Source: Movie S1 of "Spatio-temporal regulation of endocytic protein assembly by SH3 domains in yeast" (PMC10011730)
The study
The authors use mutants and live-cell fluorescence microscopy in budding yeast (Saccharomyces cerevisiae) to ask how SH3 domains, which mediate protein-protein binding, control the assembly and disassembly of proteins at sites of clathrin-mediated endocytosis.

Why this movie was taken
Las17 (the yeast WASp homolog) promotes actin nucleation at endocytic sites, and Sla1 is an SH3-domain coat protein that binds it. Both panels show living cells expressing endogenously tagged Las17-EGFP (white) and treated with latrunculin A (LatA), which blocks actin polymerization and stalls endocytic sites. Left: otherwise wild-type cells. Right: sla1Δ cells, lacking Sla1. Cells are imaged in the equatorial plane, so the plasma membrane is seen as an outline; bright spots are called patches. By the methods, this is probably wide-field epifluorescence, with about 15 min in LatA before imaging. One frame every 10 s; the printed clock runs from 00:00 to 04:50 (min:s). Scale bar 2 µm.

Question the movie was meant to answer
When actin polymerization is blocked, where are Las17 patches and how do they behave over time, with and without Sla1?

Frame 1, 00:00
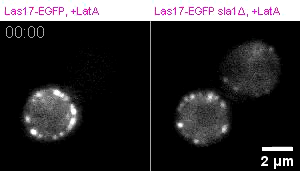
Las17 marks the late stage of clathrin-mediated endocytosis, when a coated site on the plasma membrane prepares to build actin. Normally Las17 accumulates alongside late coat proteins such as Sla1, whose SH3 domains bind its proline-rich region, help recruit it and restrain it. Once active, Las17 stimulates Arp2/3, and the branched actin network pulls the membrane inward against turgor. The site then disassembles, so in untreated cells a Las17 patch lasts only about half a minute (PMC12081870). LatA sequesters actin monomers, so sites can assemble but cannot internalise. The experiment asks whether Sla1 is needed to place and hold Las17 at these stalled sites.

Already in LatA, the wild-type cell carries Las17 in many bright patches around its cortex, some crowded until they nearly merge, over a weaker cytoplasmic pool. This fits sites that have accumulated without turning over. The lower sla1Δ cell also has cortical patches, so Sla1 is not strictly required for Las17 to reach the membrane. In other work Las17 still reached sites when the Sla1 SH3 domains that bind it were mutated, so other partners help recruit it (PMC5559269). Fewer of the mutant's patches are very bright, though the display scaling of the two panels may differ. Its neighbour shows mainly diffuse Las17 and a few faint patches, perhaps partly because it lies out of focus. One frame cannot tell whether any patch is stable.

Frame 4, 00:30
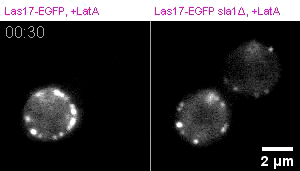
Las17 stays locked at stalled sites in the wild-type cell: over 30 s nearly every cortical patch holds its place and brightness, including the crowded run along one side. That is most of a normal patch lifetime with little turnover, as expected if sites cannot build the actin needed to finish.

Without Sla1, Las17 is less uniformly held. In the lower cell several patches persist, so LatA still stalls some sites, but a patch on the upper cortex faded within about 10 s and its weaker neighbours keep changing. In the upper cell, Las17 gathered near the cortex at two opposite places by 00:10; at 00:20 one was a bright spot and the other a diffuse cloud, both slightly inside the cell outline. By 00:30 neither was compact and only haze remained near the top, while an existing edge patch about 1.5 µm away had brightened. Las17 may be assembling or leaving the membrane without Sla1 to tether it, or clusters may have moved out of the focal plane or joined that patch. The neighbour is therefore not simply patch-poor, as its first frame suggested.

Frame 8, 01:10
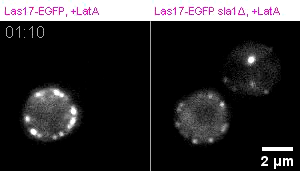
Without Sla1, Las17 now appears to be concentrating away from the membrane. In the upper sla1Δ cell, haze near the top becomes a blurred disc by 01:00, then a bright, compact spot more than 1 µm inside the outline at 01:10. The blur-then-sharp sequence suggests an existing Las17 cluster drifting into focus rather than assembling within 10 s. A second, weaker blur appears near the opposite side of the same cell, where a cloud had been at 00:20, so this cell probably holds more than one cluster. Since LatA blocks actin-driven transport, clusters probably diffuse in the cytoplasm, though patches on the cell's top or bottom membrane are not excluded. Two of the cell's edge patches dim in the same frame, so a small focus change may also have helped reveal them.

Las17 also turns over in the lower mutant cell: its brightest patch fades sharply by 00:40, a new basal one appears at 00:50, peaks at 01:00, then dims, and a broad cloud under the upper edge shrinks to a small spot by 01:10. Wild-type Las17 remains at its stalled sites throughout, consistent with Sla1 helping anchor it to the coat.

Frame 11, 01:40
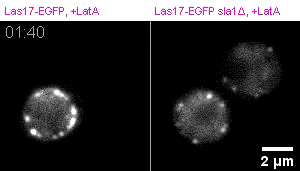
Without Sla1, Las17 clusters do not stay at one place in the cell. In the upper sla1Δ cell, the bright internal cluster is gone within 10 s, and so is the weaker blur near the opposite side. By 01:30 a diffuse Las17 cloud sits near another side of the cell, fading to haze by 01:40. It lies about 1.8 µm from where the bright cluster was and 1.6 µm from the weaker one, so either could be its source; passive diffusion could plausibly carry a cluster that far in 20 s, even with actin blocked. This favours mobile clusters over a fixed patch on the top or bottom membrane, though disassembly and an unrelated cluster coming into focus remain possible.

The lower sla1Δ cell mixes both behaviours. One basal patch disappears by 01:20, and a spot slightly inside the upper outline vanishes, returns blurred in the same place, then sharpens by 01:40, so it may be a loosely held cluster or one wobbling in and out of focus. Other cortical patches persist, so some sites still retain Las17, probably through other coat partners.

Wild-type Las17 stays at the same cortical sites, with only modest dimming at one.

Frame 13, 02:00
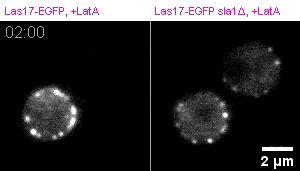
Without Sla1, Las17 keeps appearing at and disappearing from the cell edge, even though LatA blocks actin. In the lower sla1Δ cell, the bright spot just inside the upper outline is gone by 01:50. At 02:00 two bright spots sit at the edge where none was visible 10 s earlier, one between two persistent patches and one at the base. The basal spot lies within about 0.1 µm of the patch that peaked at 01:00 and was lost by 01:20, so Las17 probably returned to a site that had lost it, or came back into focus there. Neighbouring patches do not brighten with the two spots, so a focus shift of the whole cell is unlikely. Such abrupt arrival suggests preformed Las17 clusters moving into view or docking, though rapid recruitment is possible. The lost upper cluster could account for only one of them.

The upper cell gains a peripheral patch by 01:50 that persists at 02:00, so Las17 can stay at the edge for at least 10 s. Its faint patches facing the neighbour dim and return in place, probably focus flicker rather than turnover.

Wild-type Las17 remains at the same stalled sites, consistent with Sla1 stabilising its attachment.

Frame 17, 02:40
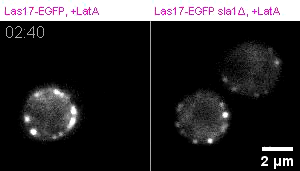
Without Sla1, Las17 can still settle at the cell edge. In the lower sla1Δ cell, both bright spots that appeared abruptly at 02:00 hold their places through 02:40. A freely diffusing cluster would probably have drifted away in 40 s, so these are more likely docked clusters or sites that recruited Las17 quickly. Other Las17-binding coat partners could provide the hold. The mutant therefore seems to lose reliability of anchoring rather than all anchoring.

No compact Las17 cluster crosses either mutant interior during this interval. A diffuse cloud inside one side of the lower cell weakens by 02:40, which could be a cluster out of focus. In the upper cell, the brightest peripheral patch stays put but dims at the end. One faint patch facing the neighbour is lost at 02:20 and 02:30, then returns at the same place. The patch next to it stays visible, so the whole cell did not leave focus; Las17 may have left and been reloaded at that site, or only that patch moved slightly.

Wild-type Las17 keeps its main stalled sites. One weak basal patch, beside the brightest one, fades by 02:30 and does not return by 02:40, so an occasional site can lose Las17 even with Sla1.

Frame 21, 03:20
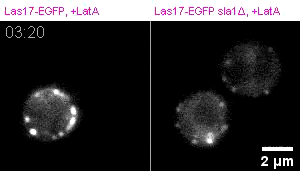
Without Sla1, Las17 holds at the cell edge for a time and then lets go. In the lower sla1Δ cell, the bright patch between two dimmer ones stays put through 03:00, then is gone at 03:10 with little fading first, about a minute after it appeared. Its neighbours remain, so a whole-cell focus shift does not explain the loss. In the upper cell, the brightest peripheral patch instead dims from 02:40 and is lost by 03:00, also after about a minute; a new, fainter side patch appears by 03:10.

At the lower cell's base, a diffuse Las17 cloud appears beside the bright patch at 02:50 and condenses into a blob just inside it by 03:20. The cloud predates the lateral loss, so it did not begin as that patch. Yet the base gains at least as much signal at 03:10 as the lateral patch loses, in the same 10 s, while the whole cell's signal hardly changes. The lateral cluster therefore probably detached as a unit and travelled the roughly 1.7 µm to the base, although disassembly and a separate cluster entering focus could look the same.

Wild-type Las17 keeps its main stalled sites, including two weak basal patches; the one lost by 02:30 stays absent.

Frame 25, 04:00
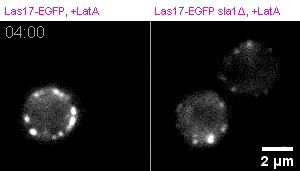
Without Sla1, Las17 is loosely placed even at a site that stays occupied. In the lower sla1Δ cell, the base carries a bright edge spot with a blurred blob just inside it. At 03:40 the edge signal lies about 0.4 µm along the membrane while the blob stays put, but by 03:50 and 04:00 a single bright patch is back at the original edge position, stretched inward over the blob. The spot and the mobile cluster probably merged there, or overlap in this view; a second spot appearing for one frame could also explain the sidestep. The return to the same place suggests that something at the site still draws Las17, probably other coat partners.

The upper cell gains a Las17 patch at its top edge by 03:30, beside earlier haze, and keeps it through 04:00. This suggests capture of a cluster from the haze, though local recruitment is possible. A side patch fades at 04:00 as another appears about 0.9 µm along the edge; the cell's outline also shifts slightly then, so a link is uncertain.

Wild-type Las17 stays at its stalled sites, consistent with Sla1-dependent anchoring.

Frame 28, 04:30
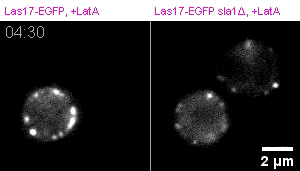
Without Sla1, Las17 again leaves one place and gathers at another within 10-20 s. In the lower sla1Δ cell, the compact basal patch is gone by 04:10, leaving a blur with roughly half of its earlier signal, so part of the Las17 probably left and the rest slipped out of focus. A faint spot near the upper edge at 04:10 is bright and compact by 04:20 and holds at 04:30. It lies within about 0.1 µm of the spot lost there by 01:50, so Las17 seems to return to particular places. Diffusion could carry a cluster from the base, nearly 3 µm away, but the upper gain matches only part of the basal loss, and a cluster returning into focus at that place is equally possible.

The upper cell gains a bright edge patch in the same way, faint at 04:10 and sharp from 04:20. Weaker patches nearby do not brighten with it at 04:20, arguing against a whole-cell focus shift. Both gains fit preformed clusters being captured, probably by other coat partners, though rapid recruitment remains possible. The patch at the upper cell's top edge stays, blurring slightly.

Wild-type Las17 keeps its stalled sites.

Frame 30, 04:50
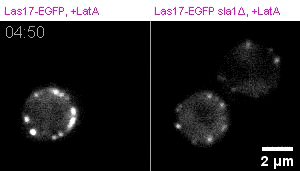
Without Sla1, Las17 remains poorly anchored to the end. In the upper sla1Δ cell, the bright edge patch gained at 04:20 dims by 04:40 and is gone at 04:50, when a patch sits about 1.6 µm along the edge and a diffuse cloud lies inside the base. That patch is within about 0.1 µm of the one seen from 01:50 to 02:50. Either it or the cloud could be the released cluster, though disassembly and separate recruitment remain possible.

In the lower cell, the basal blur condenses again into a compact patch at the same edge site, with about half the signal held there at 04:00. One cluster there probably slipped out of focus while another left, and some of that Las17 may have reached the upper-edge spot, which dims but stays. The side patch that faded at 00:40 is bright again from 04:40. Las17 therefore keeps returning to a few places, as if something there still captures it, or a loosely held cluster there moves in and out of focus.

Wild-type Las17 keeps its stalled sites, most of them throughout the movie. With actin blocked, Sla1 therefore seems to make Las17's attachment reliable rather than possible: without it, Las17 still reaches the cortex but often leaves, apparently as mobile clusters.

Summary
Las17 joins the late endocytic coat and activates Arp2/3, whose actin network pulls the membrane inward. With actin blocked by LatA, sites can assemble but cannot finish. In the wild-type cell, Las17 stays at nearly all of its cortical sites from 00:00 to 04:50; one weak basal patch is lost by 02:30 and a few others dim modestly. In untreated wild-type cells of the same study the pattern of Las17 patches is largely replaced within a minute, so this stability reflects stalled coats that keep hold of Las17.

Without Sla1, Las17 still reaches the cortex, and some dim patches persist. Brighter patches come and go: in the lower cell, one appears abruptly at 02:00 and is gone at 03:10, just as the base of that cell gains at least as much signal about 1.7 µm away. In the upper cell, a bright Las17 cluster lies well inside the outline at 01:10 and is gone 10 s later. Several lost patches are later replaced at almost exactly the same place. The simplest reading is that preformed clusters detach, diffuse and are sometimes recaptured, but focus changes and rapid assembly or disassembly could explain individual events.

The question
With Sla1, Las17 patches sit at the plasma membrane and barely move or turn over for almost five minutes (compare 00:00, 02:40 and 04:50). Without Sla1, patches are found both at the membrane and apparently inside the cell, and the bright ones last from about 10 s to two minutes in view (01:10; 02:00–03:00; base, 02:00–04:00). Persistent patches within a mutant cell do not brighten and dim together, so whole-cell focus shifts do not explain the turnover. The movie answers the question clearly for the contrast in stability, but only partly for location and mechanism. It has one focal plane, 10 s intervals, one wild-type and two mutant cells. It cannot prove that a given patch left the membrane, or that Sla1 itself is the tether.

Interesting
1. Las17 seems to travel as a compact unit. At 01:10 the internal cluster outshines every cortical patch in its cell, and the 03:10 exchange between side and base nearly conserves the cell's signal. Multivalent binding may hold Las17 together without membrane or Sla1; in other work, Las17 gathered in the cytoplasm with Vrp1, Myo5 and Bbc1 when its links to the coat were cut by combined Sla1 and Pan1 mutations (PMC5559269). Moderate confidence. Test: fast 3D tracking with a second label on Las17 partners and on coat proteins.

2. Mutant Las17 returns to the same places. In the lower cell the base (01:00, 02:00, 04:50), the upper edge (01:40, 04:20) and one side (00:30, 04:40), and in the upper cell one side (02:40, 04:50), are each occupied again within about 0.1 µm. A coat left behind could recapture clusters, or loosely held clusters could swing out of focus and back. Moderate confidence in the return, low in its cause. Test: two-colour 3D imaging with Ede1 or Sla2.

3. Two populations may exist in the mutant: dim patches stay put, such as those facing the neighbour, while bright ones are more often lost. Other partners may hold only a little Las17 per site. Low confidence. Test: FRAP and molecule counting, with further SH3-protein deletions.

